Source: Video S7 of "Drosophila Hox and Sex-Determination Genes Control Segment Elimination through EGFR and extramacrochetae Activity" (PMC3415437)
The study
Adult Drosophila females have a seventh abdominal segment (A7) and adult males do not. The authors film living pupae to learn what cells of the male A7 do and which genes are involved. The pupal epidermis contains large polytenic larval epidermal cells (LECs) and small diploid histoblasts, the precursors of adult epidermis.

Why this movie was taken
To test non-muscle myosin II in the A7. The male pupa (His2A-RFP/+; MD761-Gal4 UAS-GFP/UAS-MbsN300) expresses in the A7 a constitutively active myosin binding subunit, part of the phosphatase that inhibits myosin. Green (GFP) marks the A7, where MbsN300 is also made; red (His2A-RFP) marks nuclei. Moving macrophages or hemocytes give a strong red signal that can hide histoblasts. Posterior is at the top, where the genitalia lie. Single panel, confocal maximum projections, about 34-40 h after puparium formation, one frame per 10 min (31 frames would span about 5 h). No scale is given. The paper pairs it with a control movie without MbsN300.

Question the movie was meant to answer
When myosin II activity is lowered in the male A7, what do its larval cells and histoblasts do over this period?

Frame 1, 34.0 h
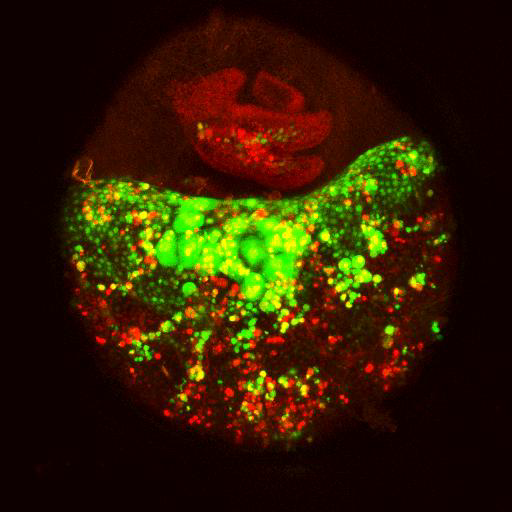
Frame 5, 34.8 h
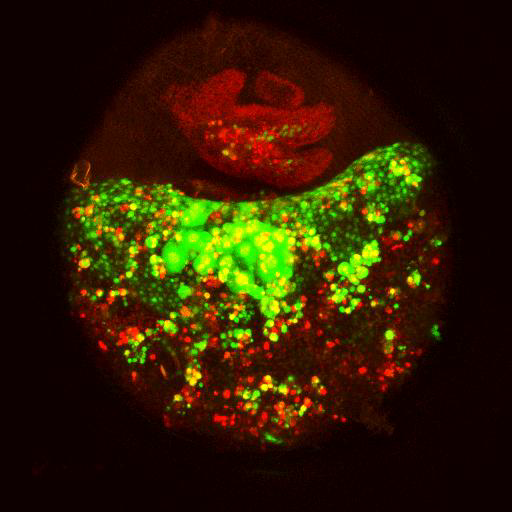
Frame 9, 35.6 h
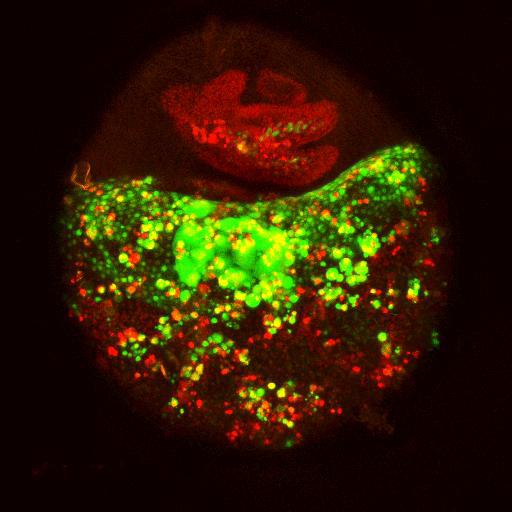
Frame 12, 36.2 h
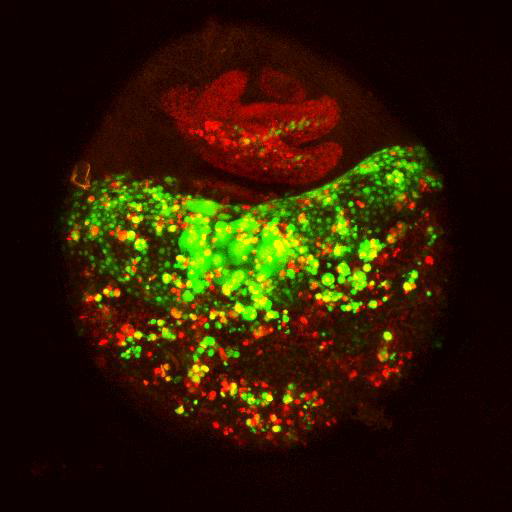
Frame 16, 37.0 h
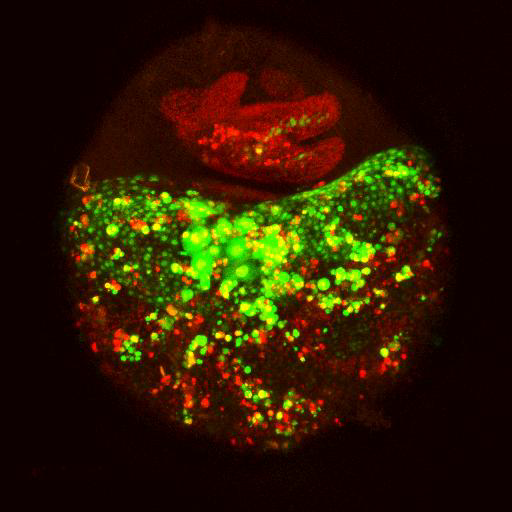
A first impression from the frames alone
With MbsN300, LECs are removed piecemeal while histoblasts stay in the A7. Frames: the broad LEC island becomes one compact remnant. Cells are lost from inside and from the genital edge, and the margins do not draw in evenly. Histoblasts remain abundant on both flanks at 40.0 h, with no clear extrusion. Per the notes, the control island contracts from all sides and its A7 halves, against about 15% here. Inference: larval-cell death or engulfment may be partly separable from the tension that shrinks the segment, so lowered myosin would remove coordination more than clearance itself. The study was designed to test this, so delay alone is probably expected; the change from concerted to piecemeal removal is the less expected part.

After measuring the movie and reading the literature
Low-myosin larval cells and histoblasts leave late
In one pupa with lowered myosin in the last male abdominal segment, the large larval cells shrink to a small remnant and the small adult precursors mostly stay, as the authors report; the larval patch also looks more broken up than in one control, but the two animals do not look the same age, so the movies cannot show that myosin changes how the cells leave.

The tests this idea needs, several stage-matched pupae with membrane and death markers, cannot be run on these files. There is one MbsN300 pupa and one control.

The male seventh abdominal segment normally disappears as large larval cells and small histoblasts sink below the surface. The reader proposed that lowering myosin leaves larval-cell removal going but makes it piecemeal, while histoblasts stay.

The basic description holds in this one pupa. The larval island falls to 31% of its area over 31 frames, against 21% in the control. Small green nuclei in two flank windows go from 62 and 66 to 54 and 75, while the control drops to 21 and 27 by frame 33, partly because its domain moves and dims.

The broken look is also in the pixels, more than I first judged. At matched fractions of starting area and with identical processing, the low-myosin island has more internal gaps and usually a more ragged outline until about 60% of it has gone. The difference then fades or reverses. Other parts of the reader's contrast fail: island edges come in unevenly in both animals, and the control loses nuclei while it shrinks.

What causes the gaps is untested. The animals do not look the same age. Segment A6, largely outside the driver domain, is full of large larval nuclei at the start of the control and not at the start of the low-myosin movie. Frame numbers also differ under one time label. I infer that the low-myosin pupa is older and holds the last, delayed larval cells. A test of which nuclei stay put did not separate it from the late control, so the size of the age gap is unknown. Saturated green and overlying macrophages add doubt. In a wild-type membrane movie the last larval cells also form an irregular patch, and published work shows that removal mode changes with stage in normal pupae.

The source paper already states that extrusion of both cell types is delayed, and its Figure S2 says some larval cells and most histoblasts persist. Figures 2 and 6 add raised myosin light chain in the male A7 and a larger A7 in MbsN300 females. The nearest other paper opened reports larger MbsN300 larval cells, late closure and, in many cases, delamination all the same. Clearance under reduced contractility is therefore already in print.

What is left is a descriptive early difference in one pupa and a caution about the staging of its control. A specific loss of coordination is possible, at about one in ten.

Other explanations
1. Myosin loss specifically changes removal from concerted to piecemeal: about 12%. For: 1 of 1 S7 has more gaps and a more ragged outline than 1 of 1 control at matched fractional area. Against: the difference goes away in the last stage; margins are uneven and nuclei are lost in control too; wild-type S5 ends irregularly; stages differ; n=1 each.
2. Gaps are mainly a display effect of brightness, saturation and macrophages: about 20% as main cause. For: a check. Against: dark rings around single LECs are plain in raw frames, and saturation would fill gaps, not open them.
3. Developmental stage alone explains the gaps: about 35% as main cause, compatible with delay. For: A6 differs at the start. Against: control at matched area fraction lacks the gaps.
4. Macrophages or neighbours remove LECs that cannot constrict: possible, untested. GFP-loaded round cells are near the island, but also in control; no capture of an intact LEC was resolved. MbsN300 may also be only a partial block.

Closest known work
Nearest opened: PMC7132776, J Cell Sci 2020. MbsN300 and Rok-RNAi LECs have larger apical area, lose contractile foci and delay abdominal closure; 60.8% of MbsN300 pupae (n=51) have closure defects, but in many cases LECs still delaminate. Same: LECs can leave with lowered contractility. Different: not the male A7, no spatial order of loss scored in passages read. What is left as new is only a descriptive early difference in island gaps in one pupa.
PMC3415437 (opened): source; delay and retention, no order of loss.
PMC11472926, PLoS Biol 2024 (opened): normal LEC death goes from isolated to clustered with stage, so stage alone changes removal mode.
PMC3314956, Dev Biol 2012 (opened): LEC migration and Rho1-driven constriction.
Ninov et al. 2007: not opened; cited in the source and a check for MbsN300 impairing LEC constriction and delaying extrusion.

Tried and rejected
My first outline comparison used different opening radii and read as no difference; the matched test went against that reading, and the claim is withdrawn. The claim that control still has many A6 LECs at its last frame is also withdrawn: large-blob counts include macrophages and the persistence test did not support it. Counting S7 LECs failed. Genital rotation as a stage marker fits S7 being later, but the driver might affect it. S15 delayed LECs form a coherent strip, but under a different manipulation. Not run because the movies cannot supply them: stage-matched replicates, membrane marker, caspase reporter, hemocyte removal.

